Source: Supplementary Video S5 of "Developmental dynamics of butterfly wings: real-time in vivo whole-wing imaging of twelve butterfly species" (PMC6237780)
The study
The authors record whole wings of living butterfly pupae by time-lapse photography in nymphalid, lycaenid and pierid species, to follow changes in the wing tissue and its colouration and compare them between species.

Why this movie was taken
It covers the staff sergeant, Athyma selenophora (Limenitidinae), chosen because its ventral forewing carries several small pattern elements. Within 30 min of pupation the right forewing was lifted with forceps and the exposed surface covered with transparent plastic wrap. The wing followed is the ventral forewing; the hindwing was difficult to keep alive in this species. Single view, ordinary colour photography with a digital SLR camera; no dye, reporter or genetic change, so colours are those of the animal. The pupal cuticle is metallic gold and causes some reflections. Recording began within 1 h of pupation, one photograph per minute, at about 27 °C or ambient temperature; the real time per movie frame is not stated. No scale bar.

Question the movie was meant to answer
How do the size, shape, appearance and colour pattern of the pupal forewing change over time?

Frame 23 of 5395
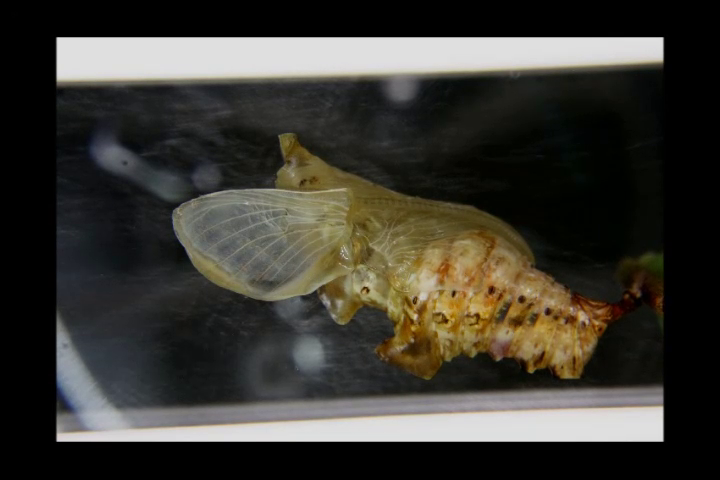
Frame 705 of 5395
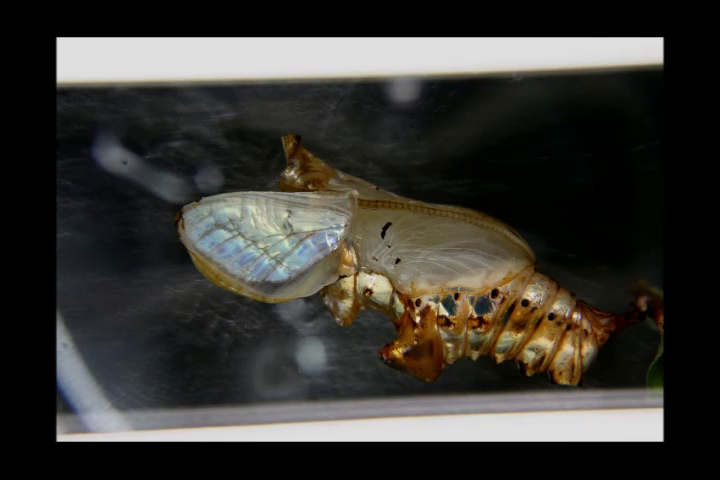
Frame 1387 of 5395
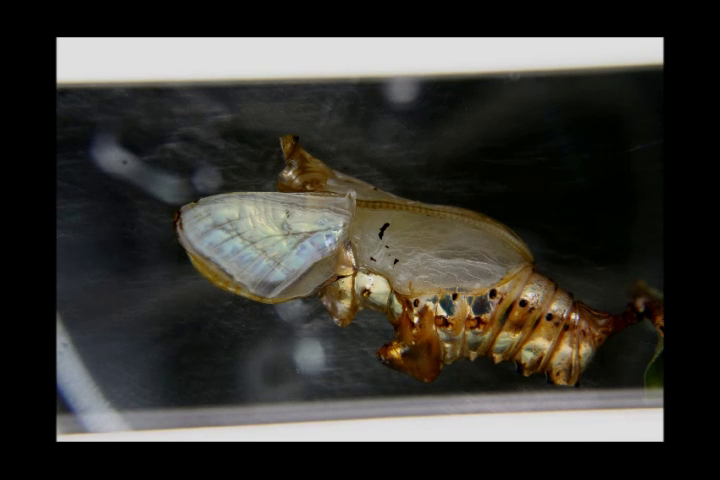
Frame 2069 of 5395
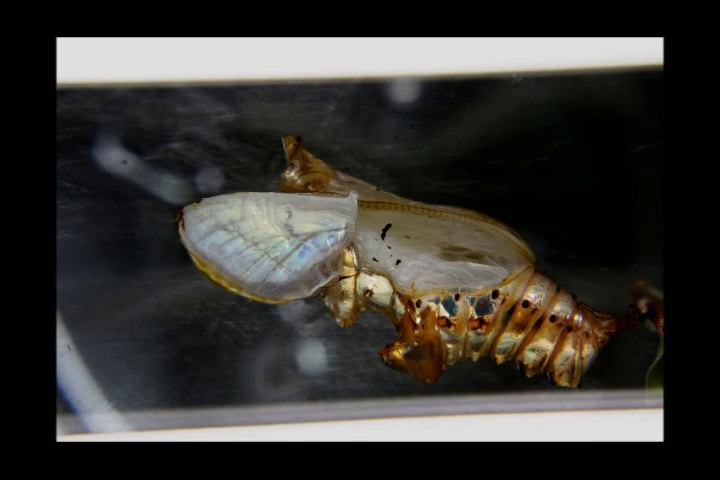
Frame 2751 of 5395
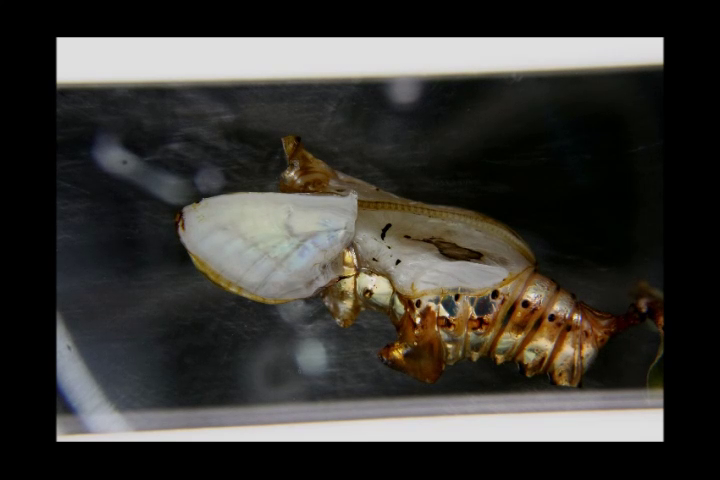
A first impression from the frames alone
The forewing sheen may be the pupa's outer mirror seen from behind through clear wing tissue. Seen: tracheae are pale at frames 1-23. By 309 they cross a bright blue-silver field as dark lines. The border of the sheen stays nearly fixed while a tissue edge moves through the dull posterior lobe (about 1387-1849). The sheen fades as milky tissue thickens. The neighbouring hindwing never becomes metallic. Inference: the reflector lies in fixed cuticle behind the veins, probably the dorsal forewing cuticle that normally faces outward and is gold elsewhere on the body. The earlier notes left open which cuticle carries it. If so, the wing is partly back-lit by its own mirror, and changes in sheen report both reflector state and tissue clarity. Dark veins could also be shadows or folds under a ventral reflector, so depth is not settled.

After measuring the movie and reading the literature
Butterfly pupa's gold mirror probably seen from behind
In the one staff sergeant pupa filmed, the blue-silver sheen on the lifted forewing lies in fixed shell rather than in moving wing tissue, and is probably the pupa's own gold outer shell seen from its inner side.

The test that would settle which cuticle is the mirror, peeling or sectioning it, cannot be done on a movie. This is also one animal from one angle, and no other movie shows a gold pupa with a lifted forewing. What follows is limited to that.

An intact pupa shows only the dorsal face of its forewing; the ventral face and hindwing are covered. Here the forewing is turned over, so the camera looks through ventral cuticle and wing tissue towards the inside of the shell that normally faces outward, which the authors describe as gold.

The observation holds. The blade is clear and grey until about frame 154, then turns violet, blue and silver. 96% of blade pixels brighten, 10% of lobe pixels, almost none of the hindwing. The white border does not change.

That the sheen is in fixed cuticle is well supported. It moves with the body to about 0.3 px while tissue edges travel about 5 and 15 px. Where the outer tissue edge withdraws, the bared strip stays iridescent, bluer in 4 of 7 transects, with no clear change in 3.

That it lies behind the tissue is supported less directly. Pale tracheae and the tissue edge stay crisp over the sheen. As tissue whitens, fine detail falls to 25% and coarse detail to 63%, with body detail at 92% and 103%. A scattering sheet in front would do this; some fine detail was lost earlier, by frame 1000, so part of the fade may have another cause. A ventral mirror remains possible, about 15%.

The sheen rises blue, then green, then red in 5 of 5 usable regions, including thorax and prothorax gold seen from outside, which suggests one kind of reflector. The thorax precedes the wing base by about 1.5 h, but the prothorax does not precede the wing cell, so no body-first order is claimed. Added layers or hydration could cause the sweep; neither was tested.

One clue is weakened. The dark lines are partly brown cuticle marks beside the tracheae, present by frame 82.

Four non-metallic or transparent cases show no sheen, though two brighten slowly. Argyreus shows cuticle marks behind moving tracheae, so cuticle can be seen through the tissue.

The Fig. 5 legend already blames metallic gold cuticle, and the figure shows the sheen appearing. Junonia wing cuticle thickens from 6 to 12 h. Left as new are depth evidence, timing and colour order in one animal; older work on golden pupae, recalled but unopened, may cover part. A modest extension.

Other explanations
Ventral cuticle as mirror (about 15%): equally fixed, and equally iridescent over a bared strip, so tests 4 and 5 do not separate it. Against it are the crisp tracheae in front and the scale-dependent fade, both indirect.
Wing tissue as mirror (about 3%): against it, fixed pattern with moving tissue and the bared strip still iridescent.
Air or fluid film, or plastic wrap (about 5%): against it, a wing-shaped border excluding the hindwing under the same wrap and a colour order shared with outer body gold. The square glint near (330,240) is unexplained.
Exposure or white balance (under 1%): white border constant.
Reflector itself fading rather than being veiled: not excluded in part. Thorax gold stays to about 3286 and is gone by 3331, while wing sheen has faded by 2467-2755; the two need not share a fate.
Hydration change rather than added layers for the colour sweep: not tested.

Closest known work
Nearest opened: PMC6237780 (source). Same: gold cuticle named as cause of reflections, sheen visible in Fig. 5b. Left as new: evidence on depth, onset timing and blue-green-red order in one animal.
PMC8320941 (opened, keyword passages): lifted Zizeeria wing, cuticle assumed immobile, epithelia moving independently; no mirror in those passages.
PMC13255644 (opened, keyword passages): Junonia orithya wing cuticle thin at 6 h, thick at 12 h; overlapping time window, no reflector.
PMC4701663 (opened, keyword passages): cuticle focal spots; no reflector there.
PMC4223918 (opened, keyword passages): animal multilayers, narrow-band or silver; no pupae.
PMC5915428 (abstract only): broadband gold scarab cuticle.
From memory, not opened: Steinbrecht and colleagues, 1980s, cuticular reflectors in golden danaine pupae; may already cover the build-up.

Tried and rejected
Claim that body gold precedes the wing: dropped, 1 of 2 patches only, and thorax red does not lead the cell. Abdomen onset: step at 253, unusable. Whole thorax box: mixed with tanning, so restricted to brightening pixels. Fixed-row bared-strip B/R: weak, 1.13 against 1.03-1.07; redone with seven transects, 4 positive. Pale-to-dark veins as back-lighting proof: not clean. Searches on gold pupae or pupal reflectors returned no paper on them.

